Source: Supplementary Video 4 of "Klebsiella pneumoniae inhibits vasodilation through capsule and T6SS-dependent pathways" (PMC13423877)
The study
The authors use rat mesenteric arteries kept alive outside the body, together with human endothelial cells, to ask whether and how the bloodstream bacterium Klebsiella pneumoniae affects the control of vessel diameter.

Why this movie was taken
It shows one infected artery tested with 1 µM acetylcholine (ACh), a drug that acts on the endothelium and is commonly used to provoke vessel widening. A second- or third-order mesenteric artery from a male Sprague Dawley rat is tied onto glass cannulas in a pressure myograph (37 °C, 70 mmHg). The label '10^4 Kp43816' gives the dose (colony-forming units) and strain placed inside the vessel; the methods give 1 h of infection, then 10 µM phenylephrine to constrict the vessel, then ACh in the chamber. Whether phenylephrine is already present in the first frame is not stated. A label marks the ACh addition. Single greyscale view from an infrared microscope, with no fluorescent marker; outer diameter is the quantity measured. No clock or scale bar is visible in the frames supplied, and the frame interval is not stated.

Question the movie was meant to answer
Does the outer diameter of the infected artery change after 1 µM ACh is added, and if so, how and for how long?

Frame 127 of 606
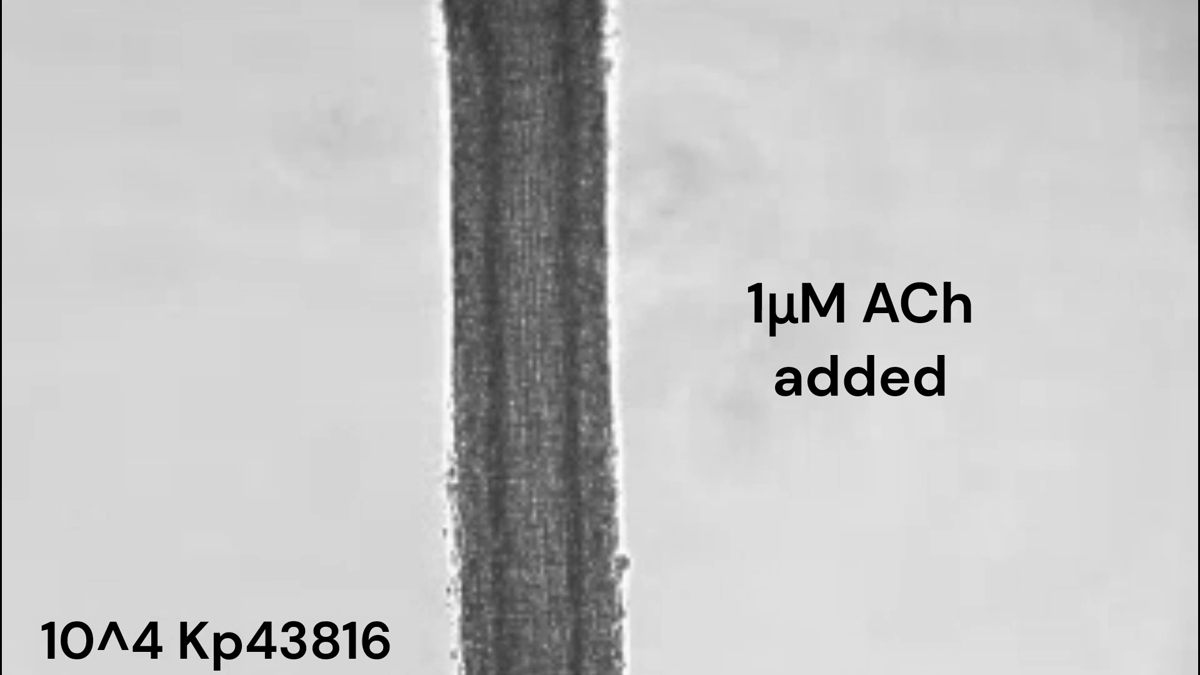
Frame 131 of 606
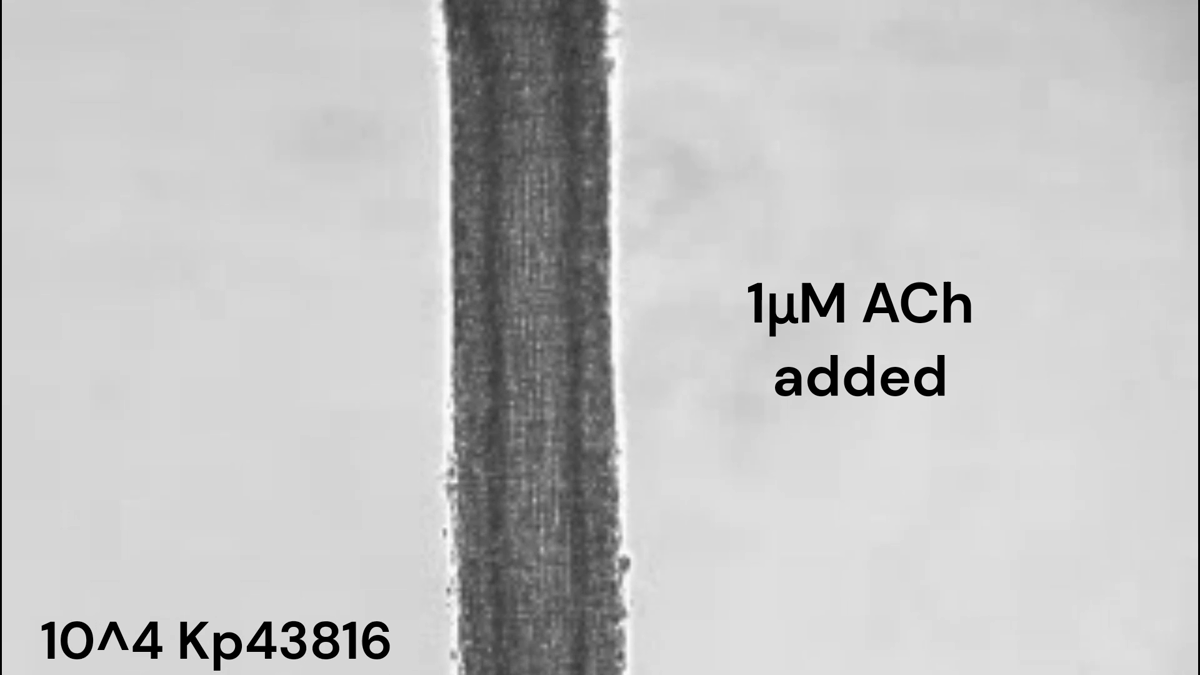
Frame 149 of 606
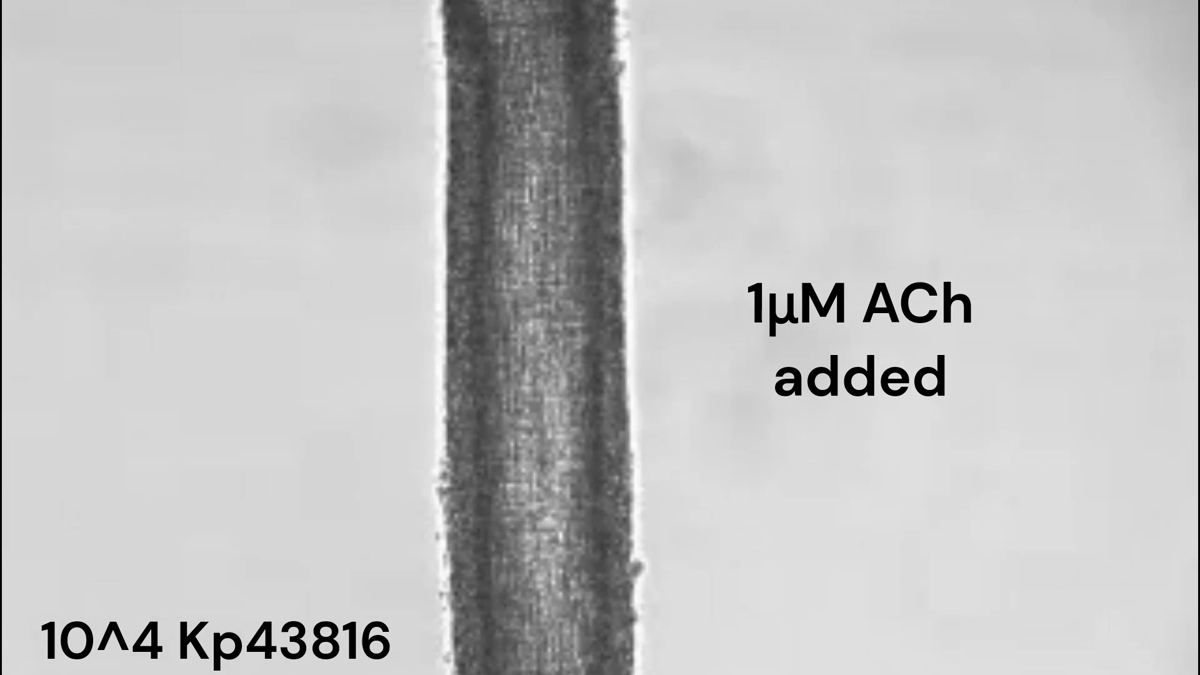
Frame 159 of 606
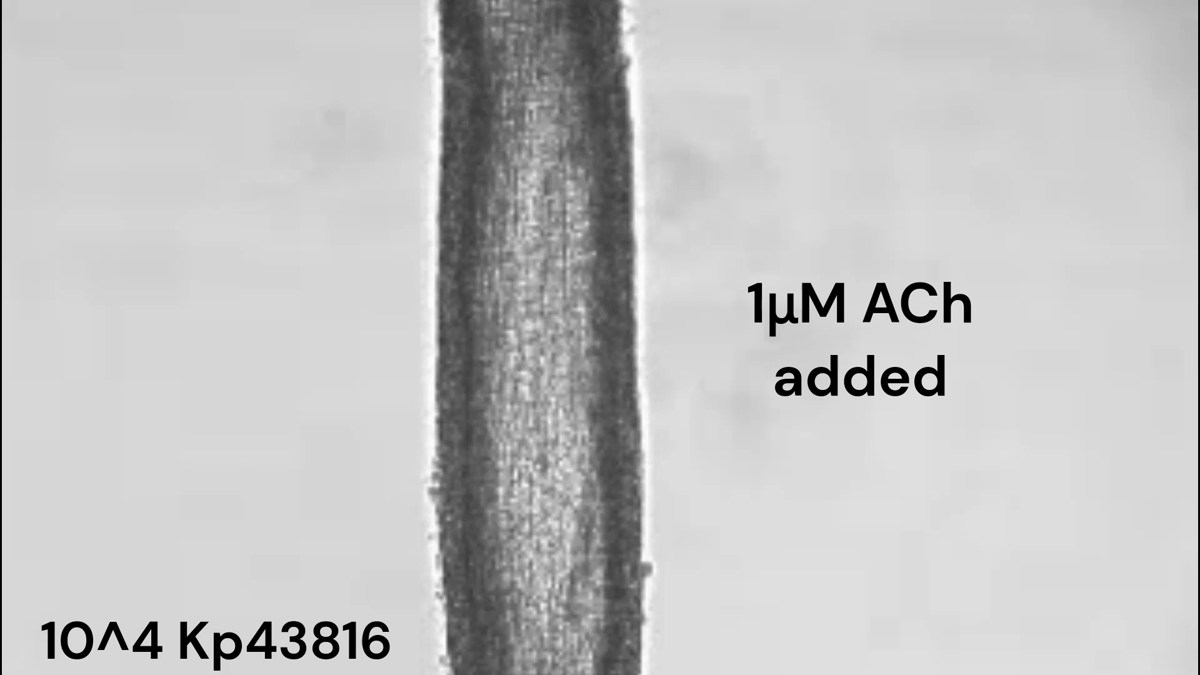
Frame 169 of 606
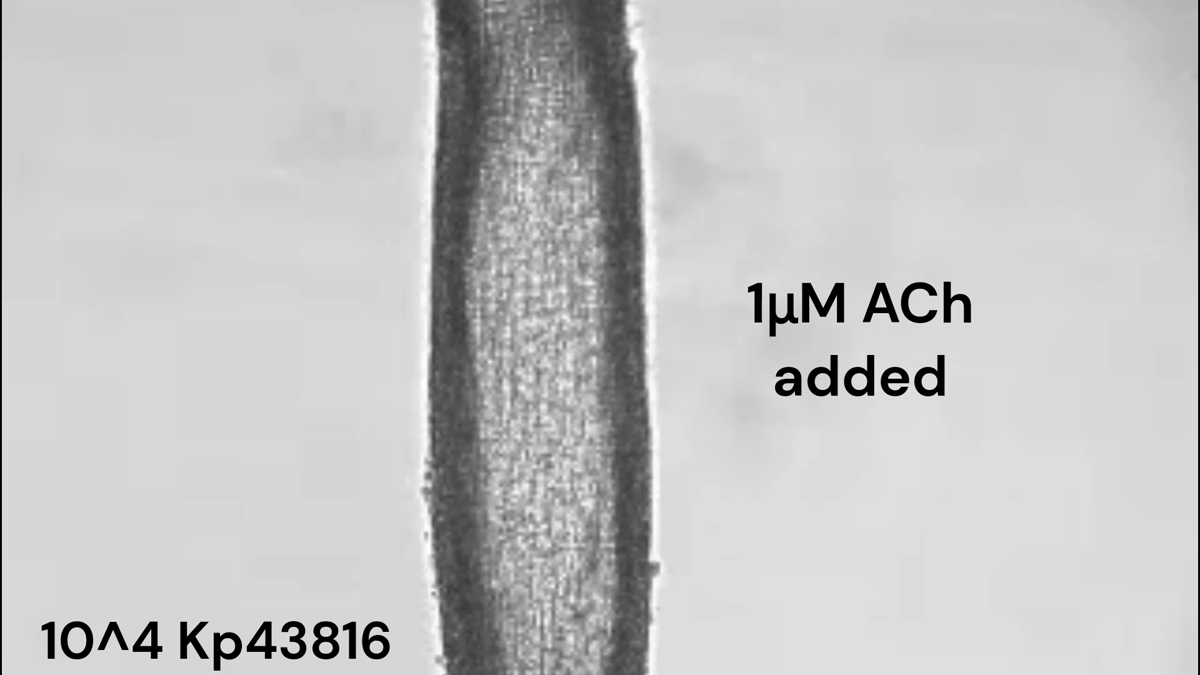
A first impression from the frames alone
The infected artery starts a near-full dilation but does not hold it. Seen: after the ACh label, outer diameter at mid-vessel rises by about 60%, holds briefly, and is mostly lost by about frame 343 with no washout labelled. The muscle then holds steady tone to the end. The companion clips cited in my summary show an uninfected artery widening by about two-thirds to 1 µM ACh and staying wide. Established: endothelial store release can start dilation, while sustained dilation needs continued calcium entry, nitric oxide or hyperpolarisation. Inference: infection may spare initiation and weaken maintenance of the signal. ACh breakdown, receptor desensitisation, washout and vessel-to-vessel variation remain alternatives.

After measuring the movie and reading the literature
Infected artery widens briefly, as the paper plots
One infected rat artery widened by about 60% after acetylcholine and then narrowed almost back to where it started, a response the paper already plots and which fits loss of nitric oxide leaving a shorter-lived second widening pathway, although no inhibitor was tested on this vessel.

The cause cannot be tested in this vessel: one infected artery was filmed at 1 uM, without inhibitors, repeat dose or washout control. What is seen is clear. At five of five heights the artery widens and then loses it. The outer diameter goes from 150 to 242 pixels, a 61% rise, and ends at 158. Half the rise is reached at frame 159 and lost by about 309. The fall starts before debris crosses, so this is not a tracking artefact. 'Near-full' goes too far: the matching published trace puts the peak at about half recovery.

The one uninfected artery filmed at 1 uM widens 57% and is still at 55% at the end. But an uninfected artery given 100 nM widens 65% and returns to within 5% of baseline. A brief dilation is therefore not peculiar to infection.

The paper plots this. Figure 1d shows the same shoulder, second peak, fall and flat line after 1 uM over about two minutes, very probably this recording. In other vessels, blocking endothelial potassium channels removes the residual dilation while blocking nitric oxide synthesis leaves it. An uninfected vessel with nitric oxide synthesis blocked also gives a transient at 1 uM. So the best account is ordinary: without nitric oxide, a weakened hyperpolarisation pathway starts a dilation it cannot hold. I put this at about 70%.

Some evidence goes against it. With MitoTEMPO, the infected peak recovers to control level in six vessels, yet the plotted trace still sags from about 345 to 235 um. The vgrG4-mutant trace sags too. Peak and maintenance may thus come apart, or some loss of sensitivity may remain. Reduced sensitivity is the main rival: 10 uM is again transient in Figures 1d and 1f, but in the complemented-strain vessel 10 uM largely holds.

The first reader's idea, initiation spared and maintenance weakened, is partly right. Failing calcium entry is not favoured: calcium amplitudes are raised in infected vessels, although events per cell fall slightly at 3 uM. Initiation is not fully spared: 100 nM does nothing in the infected movie (SV3), and group peaks at 1 uM are only about 0.25-0.3. Desensitisation may contribute; an unlabelled bath change does not fit the timing.

The nearest paper opened is the source itself. All that is left is duration, which its group data, peaks only, do not quantify; the single traces that hint at a separate maintenance defect are a lead, not a result.

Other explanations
(1) Reduced ACh sensitivity, so 1 uM acts like 100 nM in a control. For: SV1 at 100 nM is transient, as in Fig. 1c; in MitoTEMPO-treated and vgrG4-mutant-infected traces the 1 uM dilation sags while 10 uM is better held; in the complemented-strain trace 10 uM gives a larger dilation that is largely held while 1 uM fades (ED Fig. 2e). Against: in Fig. 1d and 1f 10 uM is again transient and 100 uM gives almost nothing. About 18% as main cause; it overlaps the leading account. (2) Receptor desensitisation or ACh breakdown. For: decline with ACh nominally present; 100 uM fails in Fig. 1d; group means drop at 100 uM (Fig. 2a). Against: the control stays dilated through 1-100 uM (Fig. 1c). About 8% alone. (3) Unlabelled washout or bath disturbance. For: a background ring sharpens at ~271-285 and debris crosses at ~331-363. Against: the fall begins by ~261-269, before both; methods give stepwise addition without washout; other infected traces are transient. About 3%. (4) Tracking or display artefact: under 1%; 5 of 5 rows agree and the lumen visibly opens and closes.

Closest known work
Nearest: PMC13423877 (source, opened): same experiment, same trace shape, and supplies the NO/EDH explanation. Left as new: only the unquantified duration. PMC11726972 (opened, keyword passages): K. pneumoniae and its vesicles impair ACh relaxation of mouse aorta; differs in vessel, exposure (weeks by gavage, or 24 h ex vivo for vesicles) and in using cumulative doses rather than time courses. PMC4221422 (opened, keyword passages): ACh dilates pressurised rat mesenteric arteries with NO synthase and COX blocked; no infection, time course not addressed in passages read. PMC7418934 (opened, keyword passages): NO loss raises vasoreactivity in rat mesenteric arteries; no infection.

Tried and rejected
Raw first-threshold width included debris and labels; re-measured with smoothed profiles and tighter windows. Debris as cause of the fall: rejected, it comes ~60 frames later. Whole-field brightness change: none. The idea that controls never show a transient: rejected by SV1. My earlier statement that more agonist does not restore a plateau: narrowed, because it holds in Fig. 1d and 1f but not in ED Fig. 2e. Durations across movies in seconds: not compared; no clock, and ~2 frames/s rests only on matching Fig. 1d. SV2 also shows a partial ~14% rise and dip before its main dilation, unexplained. SV5 was viewed, not measured.

